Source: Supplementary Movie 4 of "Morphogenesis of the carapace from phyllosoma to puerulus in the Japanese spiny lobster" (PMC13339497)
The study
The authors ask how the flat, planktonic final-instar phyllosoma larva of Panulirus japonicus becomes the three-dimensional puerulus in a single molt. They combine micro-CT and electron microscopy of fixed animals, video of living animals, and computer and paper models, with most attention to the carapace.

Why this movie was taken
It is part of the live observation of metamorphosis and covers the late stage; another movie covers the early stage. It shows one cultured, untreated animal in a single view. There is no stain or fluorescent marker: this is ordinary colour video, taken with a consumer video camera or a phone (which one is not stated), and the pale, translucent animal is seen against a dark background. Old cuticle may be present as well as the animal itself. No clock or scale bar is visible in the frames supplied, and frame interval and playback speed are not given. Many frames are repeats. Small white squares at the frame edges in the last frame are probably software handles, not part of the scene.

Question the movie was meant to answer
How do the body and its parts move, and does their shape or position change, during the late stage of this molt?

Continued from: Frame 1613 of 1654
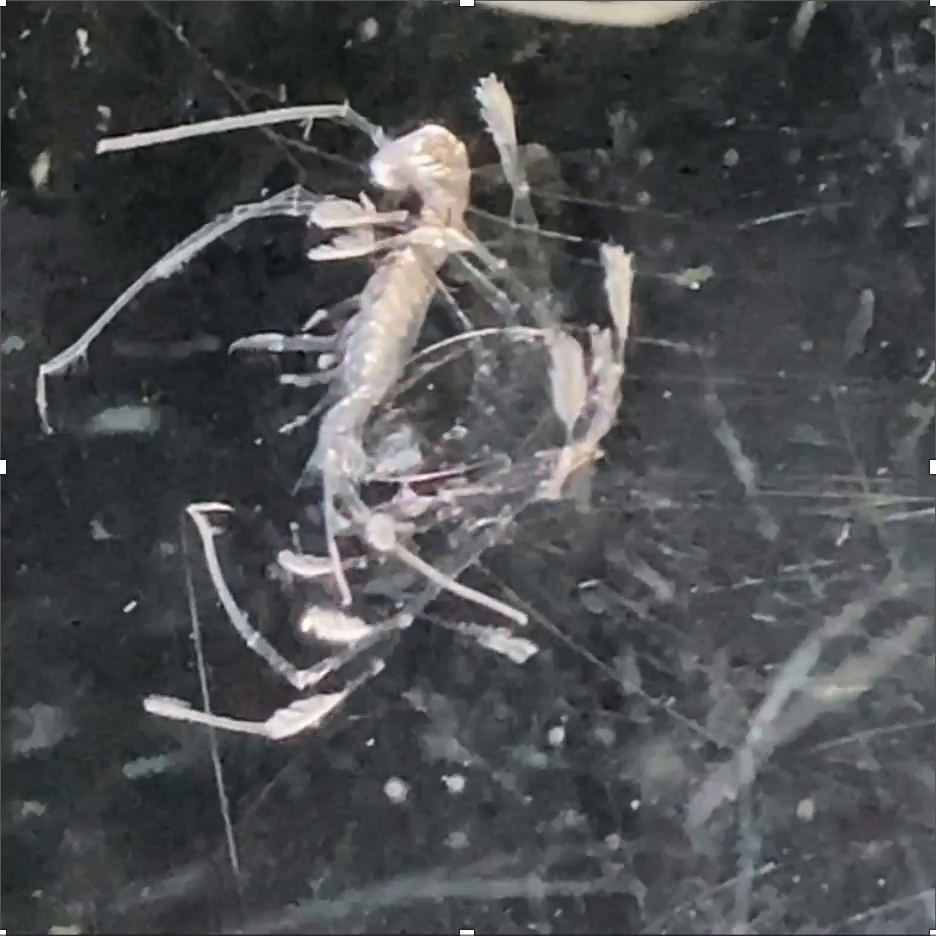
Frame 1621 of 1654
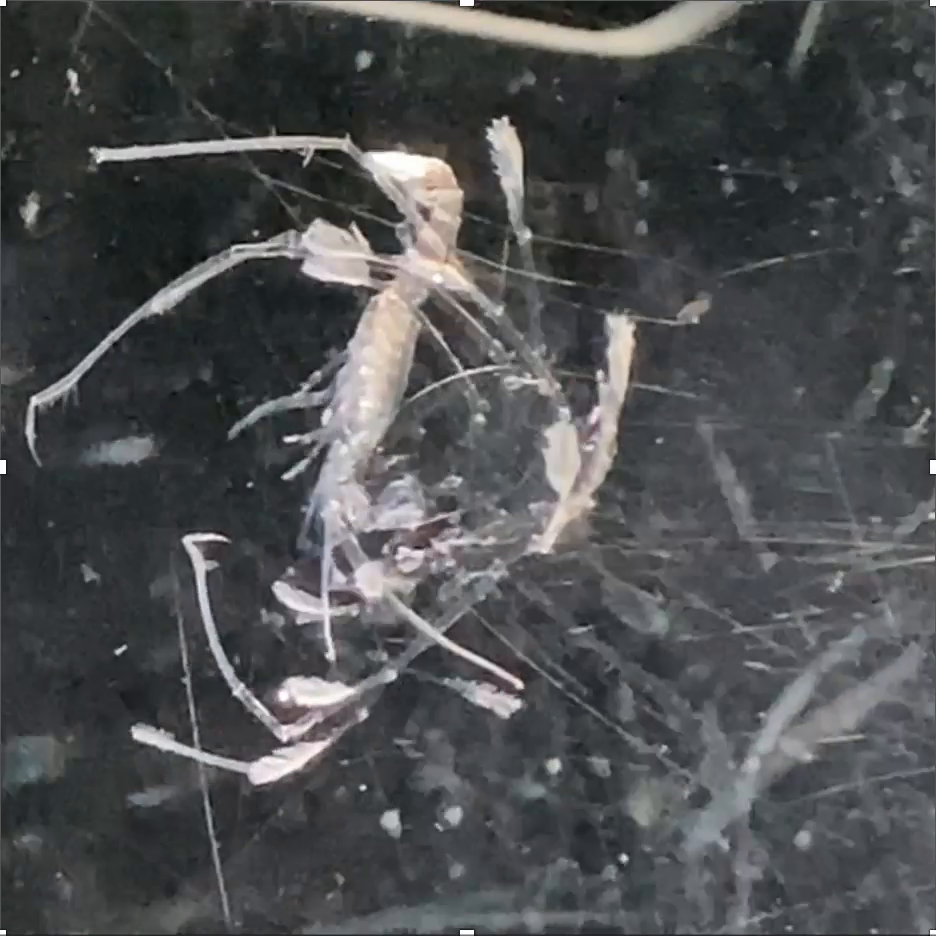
The puerulus stops swimming and holds its abdomen curled, so this looks like a short recovery after the stroke while thoracic muscles reset the legs. The hooked walking leg sweeps gradually headward, from jutting straight out to slanting along the flank, and the shorter legs near it follow. The trunk narrows and looks slightly longer, which fits a small roll and levelling better than growth or carapace reshaping.

Below the abdominal bend, two thin lobes overlap into one broader lobe. They are the feathery exopods of the cast limbs that cross the abdomen, since a long, jointed old limb continues from one of them, so the abdomen is still hooked by the cast even while its fan is free.

Cast limbs on the opposite flank close together and drift headward, probably carried by the roll and residual water flow. The head rods stay splayed forward and strands still surround the head, so no further release is visible. Most of the whole-scene shift is camera movement.

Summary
The epidermis had already built the puerulus body, pale and probably soft, before the movie starts. What the movie shows is mainly muscular escape from the old cuticle. Early on (to frame 613), thoracic muscles swing and spread the walking legs while the feathery cast limbs stay passive, and the empty, segmented old abdomen is stretched open behind the tail (379–394, again 541–556). The tail fan lies just outside this sleeve from about 556. A first abdominal flexion (760–766) and a second (778–781) leave the sleeve behind, so the tail is very likely free. Further strokes turn the trunk nearly end for end by 949, and by 1025 probable pleopods unfold.

From then on two links remain. One is at the head; the other, from about 1129, is a pair of cast limbs looped across the abdomen. Abdominal strokes tow the cast (1057–1066), swing the body about the head (1117–1153, 1243–1252) or draw the cast out into a train (1351–1378), alternating with slower leg work and extension. During the stroke at about 1369–1378 the eyes probably leave their old cuticle. After further strokes at about 1450 and 1591, the puerulus rests curled at 1621, with strands still around its head. Complete release is never shown.

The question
The movie partly answers it. Movement is clear: legs fold and spread (from about 97), the tail fan opens (778), the abdomen flexes and extends repeatedly (763, 781, 898, 1060, 1123, 1351, 1372, 1450, 1591), and the trunk reverses and pivots (949, 1252). Position relative to the cast changes from lying among its limbs (1) to being held at the head and hooked by two old limbs at the abdomen (1153 onward). The body outline also changes greatly, but posture and roll explain this. Carapace reshaping is not answered. A smooth, rounded shield is already visible at 1117, with no detectable change afterward. A single view, camera movement and no scale bar could hide slow expansion. Without a frame interval, speeds cannot be given, and the first eighty or so and last thirty frames are still repeats.

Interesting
First, the puerulus flexes as in the tail flip of other decapods, a rapid flexion of the abdomen against the thorax (PMC11288282), while still linked to its cast (763, 781, 1351–1372). Abdominal motor circuits and muscles may therefore be functional before release and serve as an escape engine. I am fairly confident of the movement but not of its neural basis; timed high-speed video with muscle recordings would test it.

Second, the tail and trunk come free while the head stays held. Long antennae may be the last parts withdrawn, and cast limbs looped over the abdomen add to the hold. The study's full-length movie, which appears to show the same molt, fits the first idea: forceps are used on the cast, and long, ringed antennae are seen afterwards. That help also means this animal's delay may not be typical. I am moderately sure of the order and unsure of the cause. Filming many animals without handling, with and without water flow, and examining the casts could separate these.

Third, paired clear ovals travel with the head (1153) but lie ahead of it, left in the cast, from about 1375. They are probably the cuticle of the stalked larval eyes, which would mark when the eyes withdraw. Confidence is moderate to good; electron microscopy of the recovered cast could look for corneal facets.

